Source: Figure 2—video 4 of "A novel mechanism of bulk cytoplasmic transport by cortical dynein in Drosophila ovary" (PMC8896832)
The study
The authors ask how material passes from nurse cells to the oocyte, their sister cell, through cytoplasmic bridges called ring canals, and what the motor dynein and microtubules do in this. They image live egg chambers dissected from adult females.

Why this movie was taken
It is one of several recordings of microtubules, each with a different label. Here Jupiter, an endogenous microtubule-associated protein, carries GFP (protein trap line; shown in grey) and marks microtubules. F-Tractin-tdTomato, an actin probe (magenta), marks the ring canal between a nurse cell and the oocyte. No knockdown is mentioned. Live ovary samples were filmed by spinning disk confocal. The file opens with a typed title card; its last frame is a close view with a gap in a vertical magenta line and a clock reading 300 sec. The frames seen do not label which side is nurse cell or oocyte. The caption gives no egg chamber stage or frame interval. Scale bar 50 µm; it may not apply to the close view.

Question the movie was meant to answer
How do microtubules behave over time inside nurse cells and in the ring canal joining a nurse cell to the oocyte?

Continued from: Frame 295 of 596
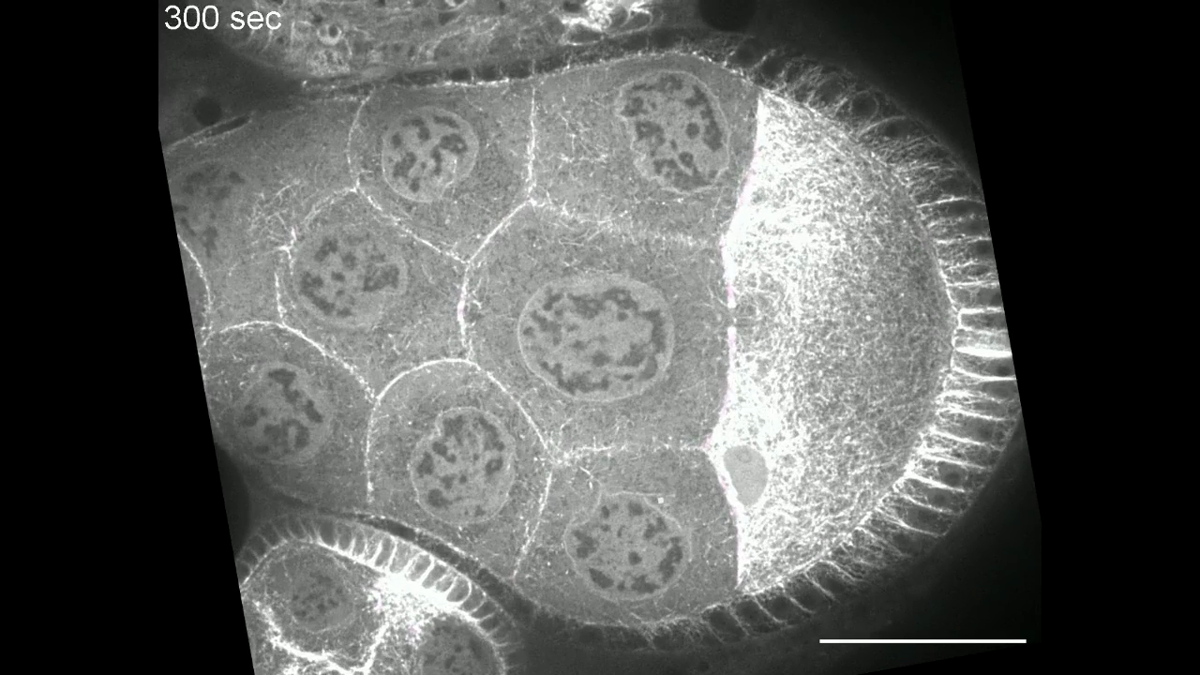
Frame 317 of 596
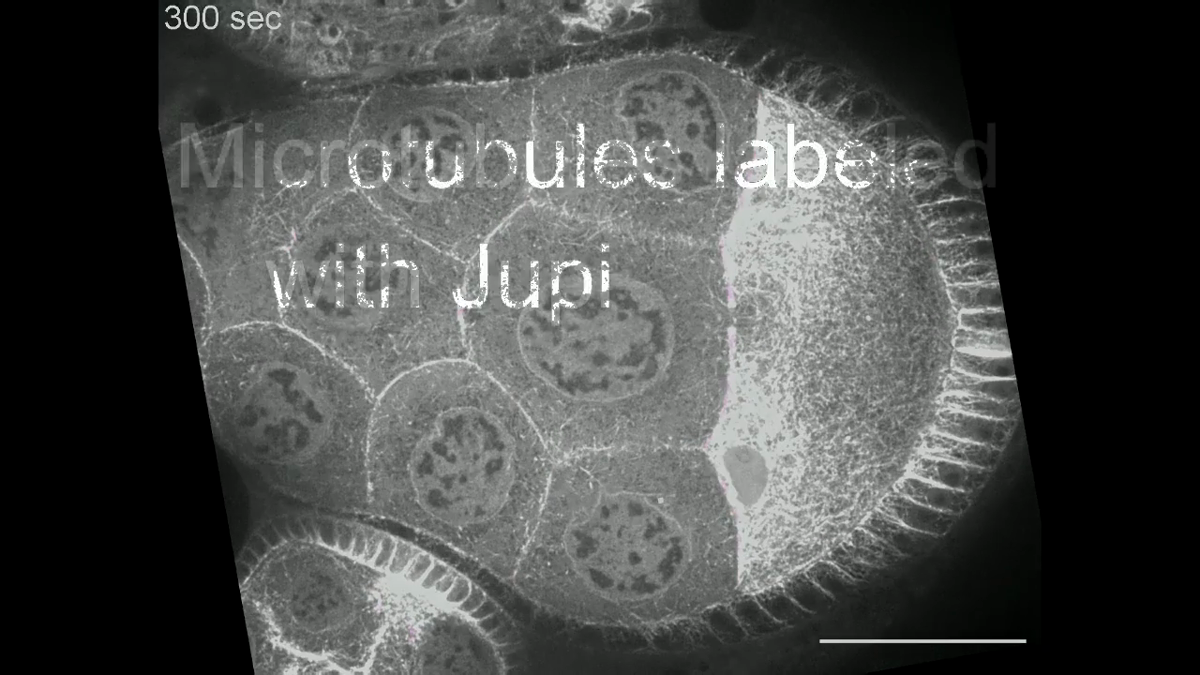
The egg chamber did not change over this interval: the clock is held at 300 sec, so the falling Jupiter-GFP signal is the fade to a new card ("Microtubules labeled with Jupi…") and not microtubule loss.

The held end state does show that the route from the central nurse cell to the oocyte is still open, a gap of roughly 4.5 µm between labelled rims. Wispy Jupiter-labelled strands lie at its nurse-cell mouth, and faint ones appear to lie within the opening. Microtubules are therefore probably present in the passage itself; a still image cannot say whether these particular ones are moving, growing or stalled, but they sit in the stream that was still running inward just before the recording stopped.

A small Jupiter-poor patch, crossed and ringed by curved strands, remains just inside the oocyte, so filling of the pocket is partial at most.

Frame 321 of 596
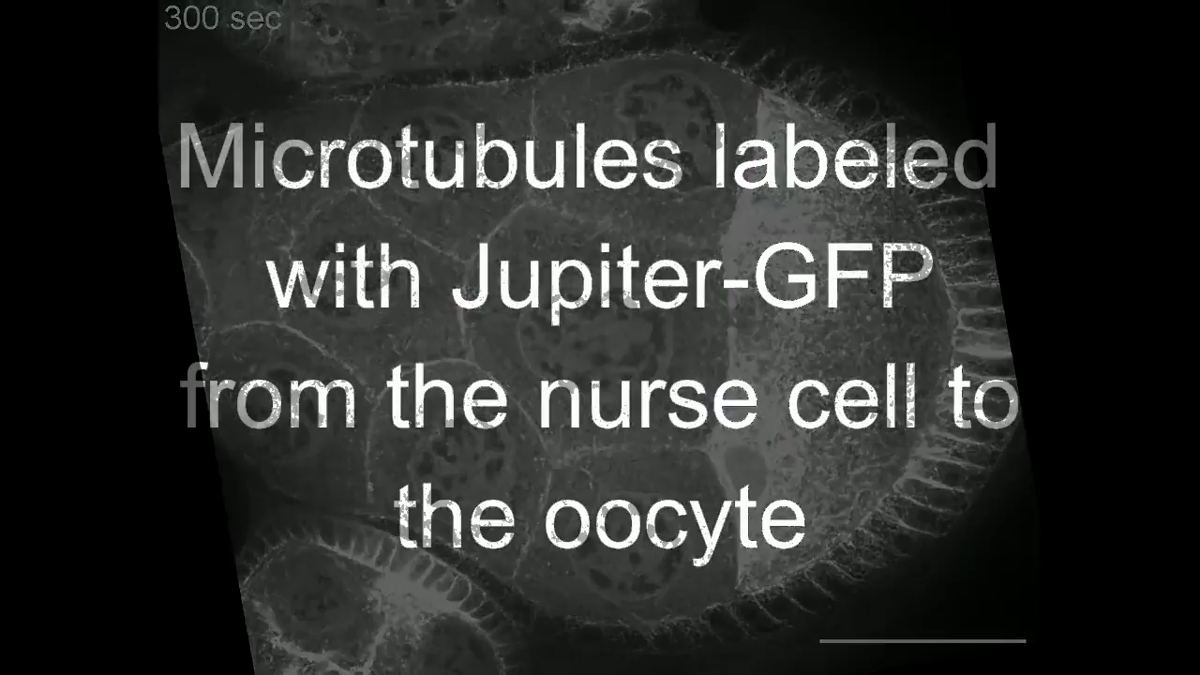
The egg chamber did not change over this interval: the clock stays at 300 sec, and Jupiter-GFP dims equally in nurse cells, oocyte and follicle cells as the card takes over, so no microtubules are being lost. The finished card, "Microtubules labeled with Jupiter-GFP from the nurse cell to the oocyte", names the route and direction to examine but is not evidence for either.

The wide view leaves the canal from the central nurse cell open, with its F-Tractin-labelled rims still in place. The roughly 4.5 µm gap may be less than the canal's full width, because an optical section need not pass through its centre.

The useful test next is the trailing end of a filament. If it too enters the oocyte, the polymer itself has moved; if only the leading end advances, growth is enough. Dark organelles moving in step beside it would point to shared cytoplasmic flow, although moving microtubules could also drive that flow.

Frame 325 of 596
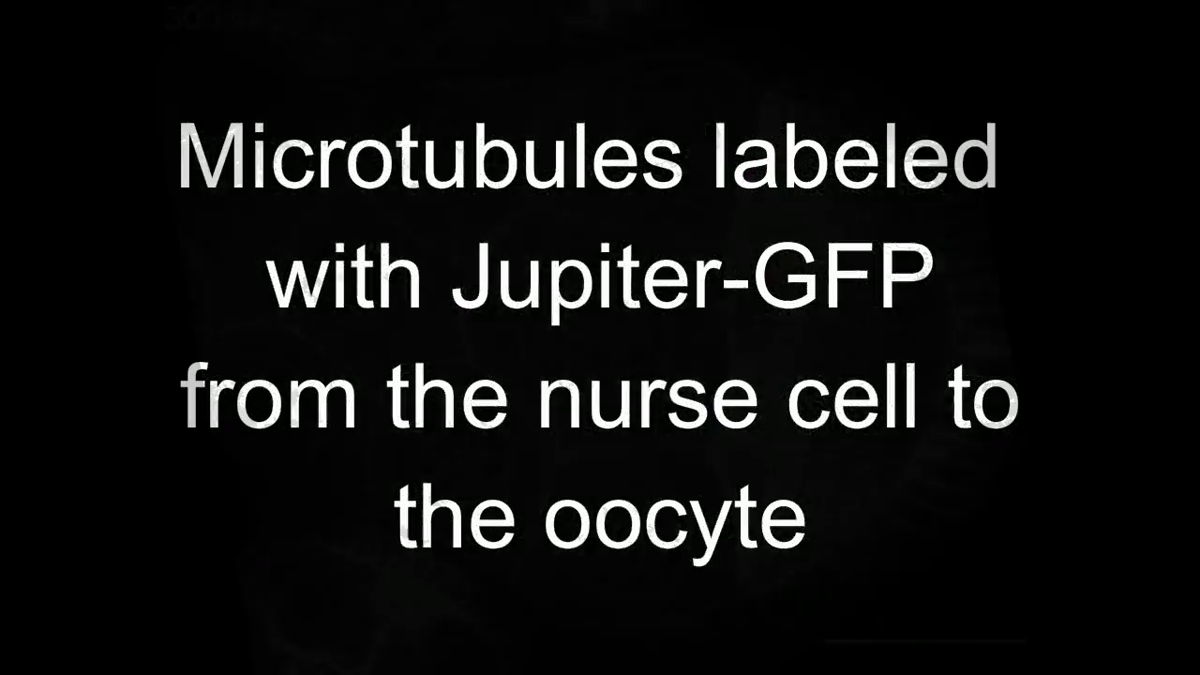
The egg chamber did not change over this interval. The clock stays at 300 sec while nurse cells, oocyte and follicle cells all fade evenly to black behind the finished card, so the vanishing Jupiter-GFP says nothing about microtubule stability.

The wide view therefore closes with the canal between the central nurse cell and the oocyte open and microtubule-labelled cytoplasm streaming through it toward the oocyte at tens of nanometres per second, faster early than late. Individual strands at the mouth come and go over tens of seconds, and none has been followed from its rear end in the nurse cell to complete entry into the oocyte. The view this card introduces may show single filaments better.

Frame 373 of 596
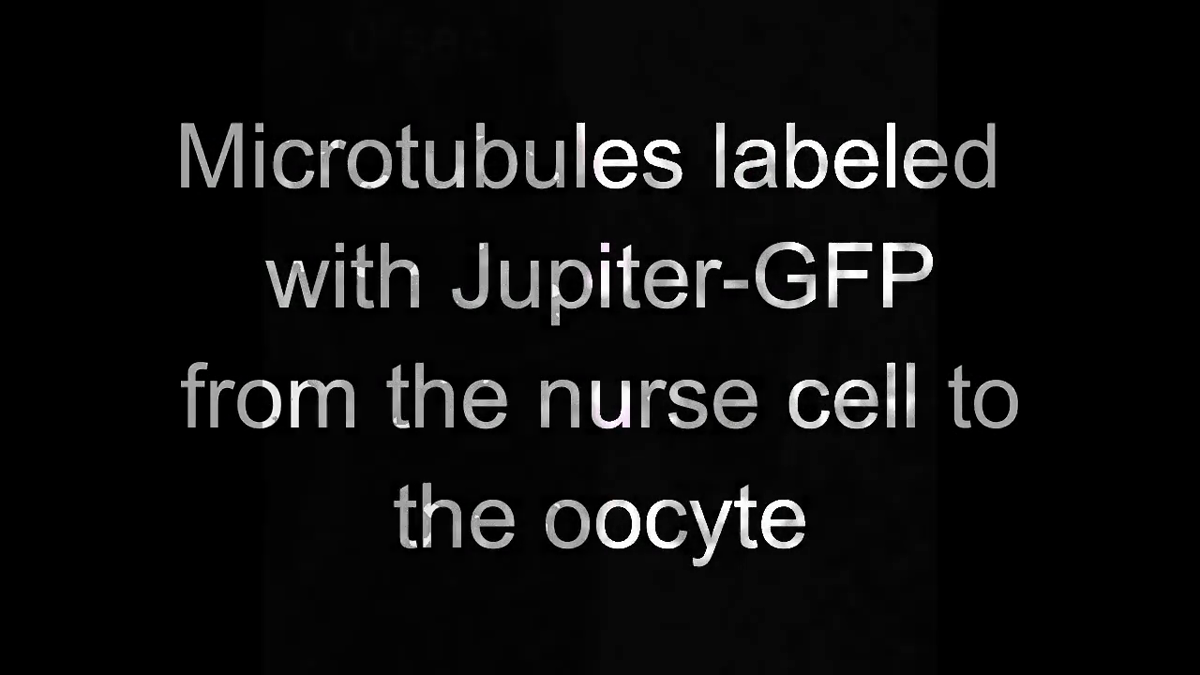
The close view of the canal is only beginning to emerge through the card, so no new microtubule movement can be judged yet. Two cells can just be told apart: a faint step in Jupiter-GFP divides the field, with a trace of F-Tractin near the border. The brighter side is probably the oocyte, because its network was denser in the wide view, and the dimmer side would then be the nurse cell.

If this holds once the cells are clear, the step itself is informative. An open canal would tend to even out freely mixing cytoplasm, so a sharp difference in polymer across it suggests that the oocyte builds, retains or gathers microtubules faster than mixing can dilute them. The inward stream seen in the wide view brings polymer from the nurse cell, but it arrives in sparser cytoplasm, so local assembly or retention in the oocyte is probably needed to explain the contrast.

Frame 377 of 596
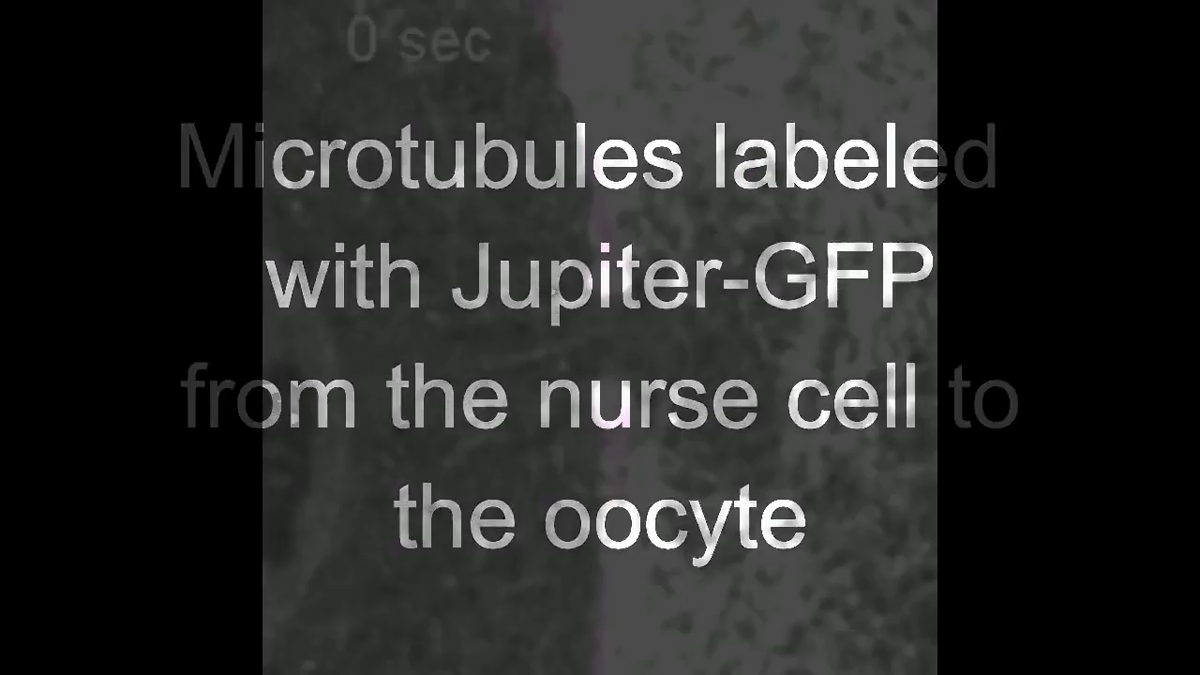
The oocyte holds much more Jupiter-labelled polymer than the nurse cell, as suspected. Its Jupiter-GFP signal is dense right up to the shared border on either side of a stretch hidden by lettering, although about a fifth of it is saturated there, so the contrast cannot be measured. The clock reads 0 sec: the cells are emerging through the card, and nothing has moved yet.

The nurse cell has a sparser network in which individual strands stand out. One faint strand slants toward the border's middle, where traces of F-Tractin lie above and below the hidden stretch, probably the ring canal. That sparseness makes the nurse-cell side the better place to follow single filaments.

Small Jupiter-poor gaps dot the oocyte, more away from the border than beside it. They are probably yolk, lipid droplets or other organelles that exclude microtubules, and could serve as natural tracers: organelles and filaments drifting together would suggest shared flow, while filaments moving past them would favour sliding.

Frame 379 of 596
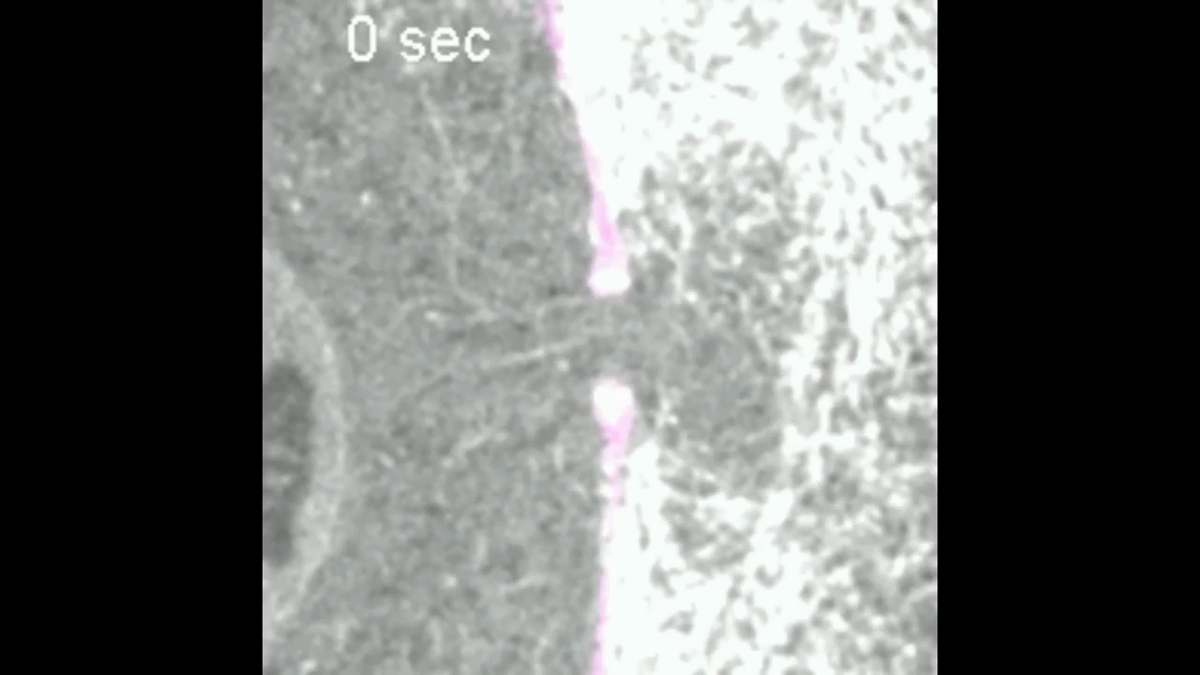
The ring canal joins the two cytoplasms through an open channel, and the oocyte's dense network gives way just behind it. F-Tractin marks two thick rims where the canal wall is cut, about 4.5 µm apart, and nurse-cell-like cytoplasm, with similarly low Jupiter-GFP and fine texture, continues between them into a rounded pocket some 9 µm deep in the oocyte. That continuity strengthens the idea that the pocket holds nurse-cell material not yet mixed in, although local exclusion of oocyte microtubules could look the same.

In the nurse cell, several Jupiter-labelled strands, probably bundles, slant from the region between its nucleus and the canal toward the opening. The longest almost reaches the gap, so filaments lie along the inward stream. The clock still reads 0 sec, so alignment is all this frame shows.

This is the canal of the central nurse cell, enlarged from the same recording as the wide view. It can sharpen what was seen there but is not a second, independent case.

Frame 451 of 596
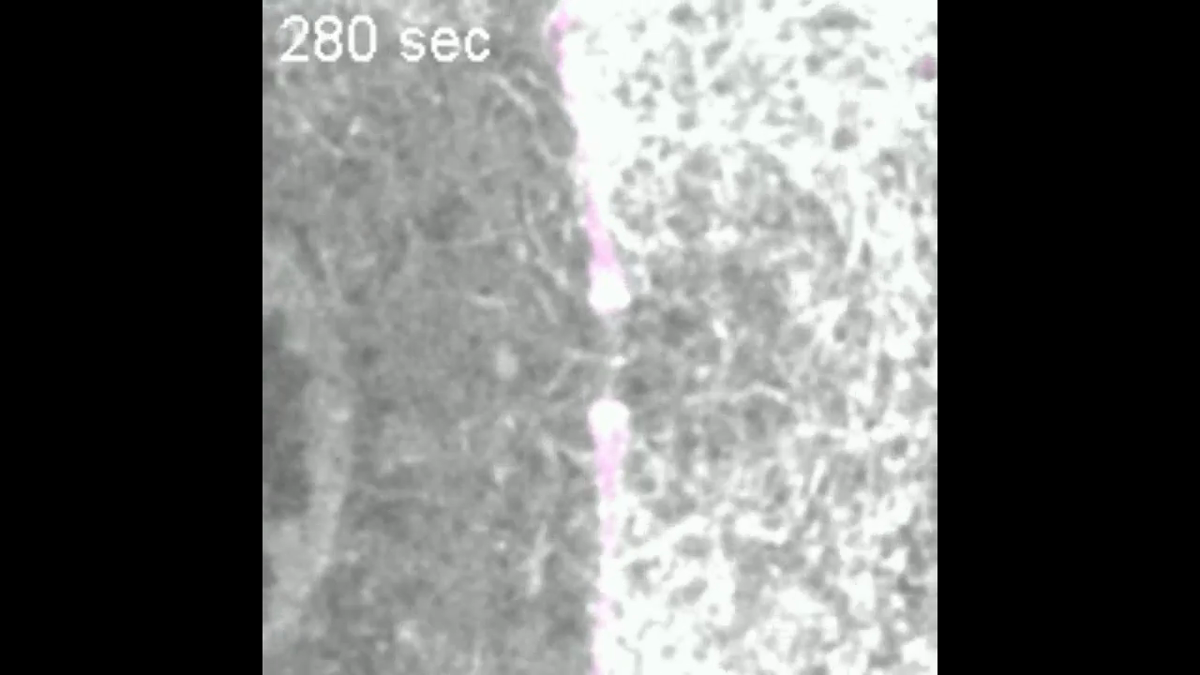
Microtubules and the cytoplasm holding them pass through the canal into the oocyte. Jupiter-labelled bundles funnel in along both F-Tractin-marked rims by 40 to 100 sec, and the texture between them moves inward at 50 to 100 nm/s while the rims stay still. The clearest single case is a bent strand: from 90 to 100 sec its sharply turned front advances about 1.5 µm deeper into the oocyte pocket while its straight part still lies in the opening. A front that buckles as it advances fits a filament pushed or carried in against resistance, and is hard to explain by tip growth alone. By 105 to 110 sec the canal is clear of it and a faint curved piece lies deeper, but the rear end is not tracked through.

The pocket also responds. It is smooth and clear about 180 to 200 sec, stays at its largest until about 250 sec with more strands inside, and is crossed by mesh at 280 sec. Mixing with the oocyte network is likely. The gap between rims stays open, so a small focal shift may add to this without having left the canal's middle.

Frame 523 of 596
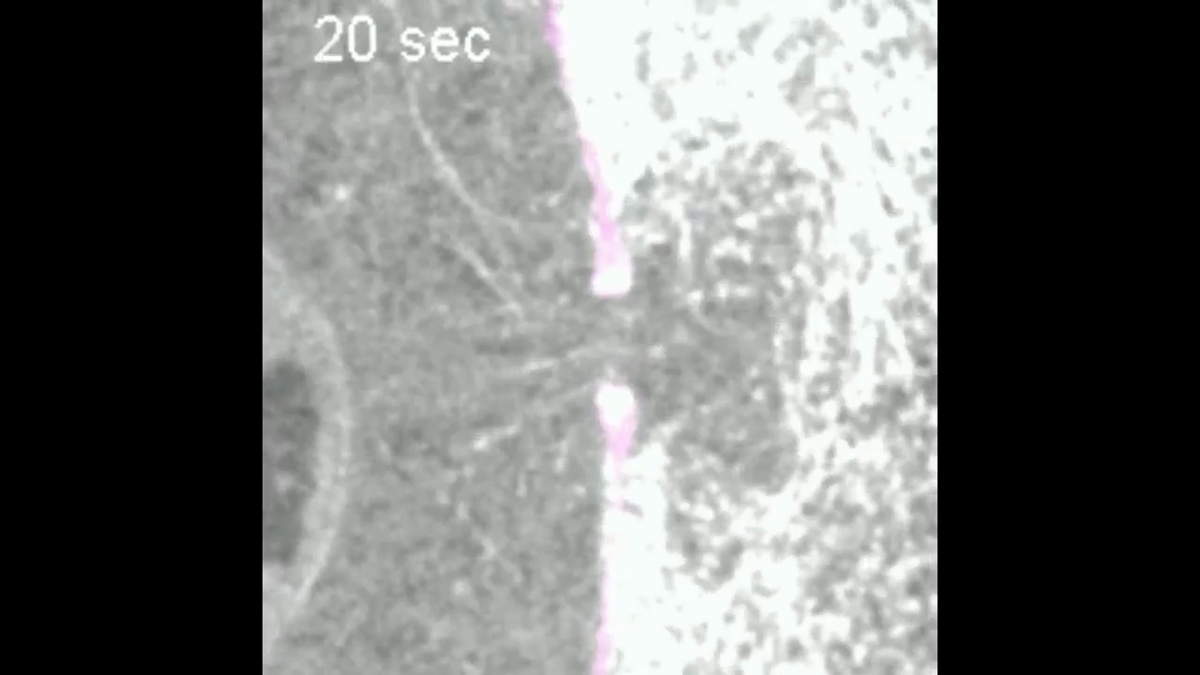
The nurse cell passes both microtubules and cytoplasm into the oocyte. The recording has restarted twice, so the pocket's apparent reopening is replay, but it offers new time points. A pair of slanting Jupiter-labelled strands lies nearer the opening at 30 than at 20 sec, displaced along much of its length rather than just extended, which favours movement over growth at the tips. By 90 sec a bright bundle curves round one F-Tractin rim into the canal.

Filaments do not move alone. Dark patches between them shift inward at the same rate as the strands, and a rounded Jupiter-bright body in the nurse cell, of unknown nature, travels from about 7 to 3.5 µm from the canal between 255 and 300 sec, near 90 nm/s. That suggests shared flow, whether driven by moving microtubules or carrying them. At 150 sec fine streaks run through the canal into a deep pocket, while dense oocyte microtubules line its far side, as if incoming cytoplasm pushed them aside; the streaks have faded by 210 sec.

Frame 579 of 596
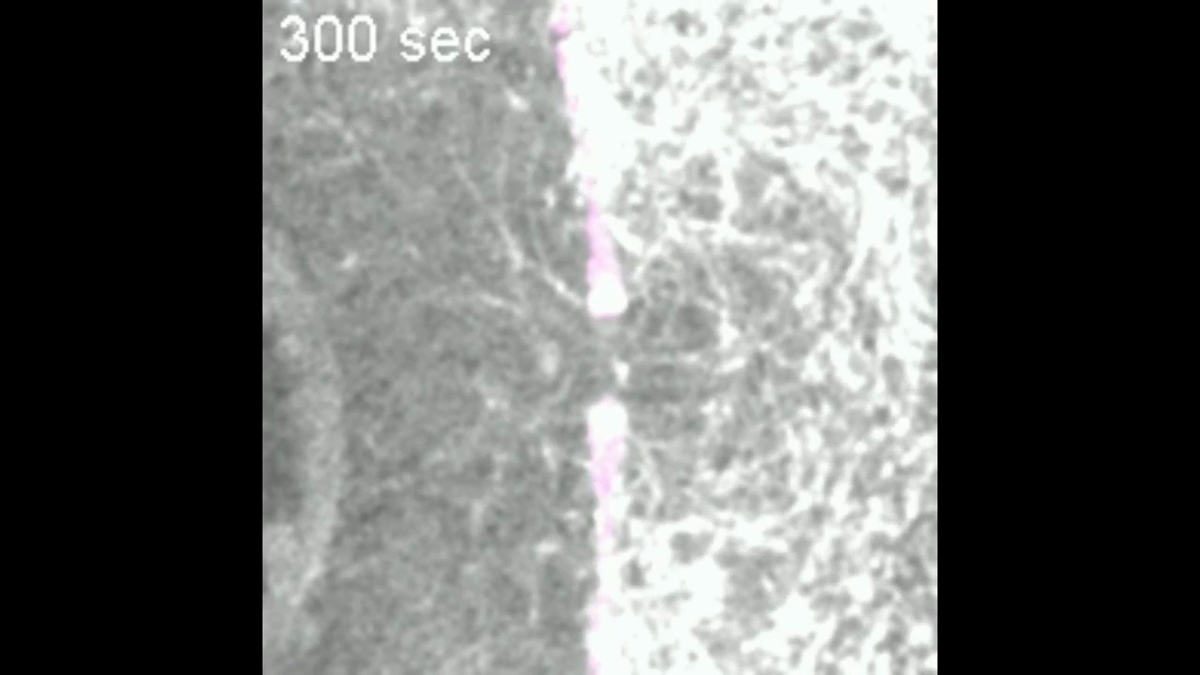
The nurse cell sends its fastest stream through the middle of the canal, while microtubule bundles lying against the canal's edge linger. Beside one F-Tractin rim a long Jupiter-labelled strand reaches the canal by 50 sec and is about 10 µm long at 70 sec; some 8 µm of it is still there at 120 sec, and its visible rear then creeps only about a micrometre toward the rim in 25 sec before the strand is lost after 160 sec. Slow drawing-in, shrinkage from the rear or tilting out of focus could each do this, so it does not show a whole filament entering. Texture in mid-opening meanwhile moves at about 100 nm/s. Drag at the wall or tethering to the rim could hold the edge bundles back. Strands also span the canal at 70 and 160 sec.

The pocket becomes smoother by 120 sec, with oocyte bundles curving along its far side, which fits nurse-cell cytoplasm arriving. By 300 sec a mesh invades it, probably through mixing, but the nurse-cell nucleus has blurred, so focus contributes; the gap itself stays nearly as wide.

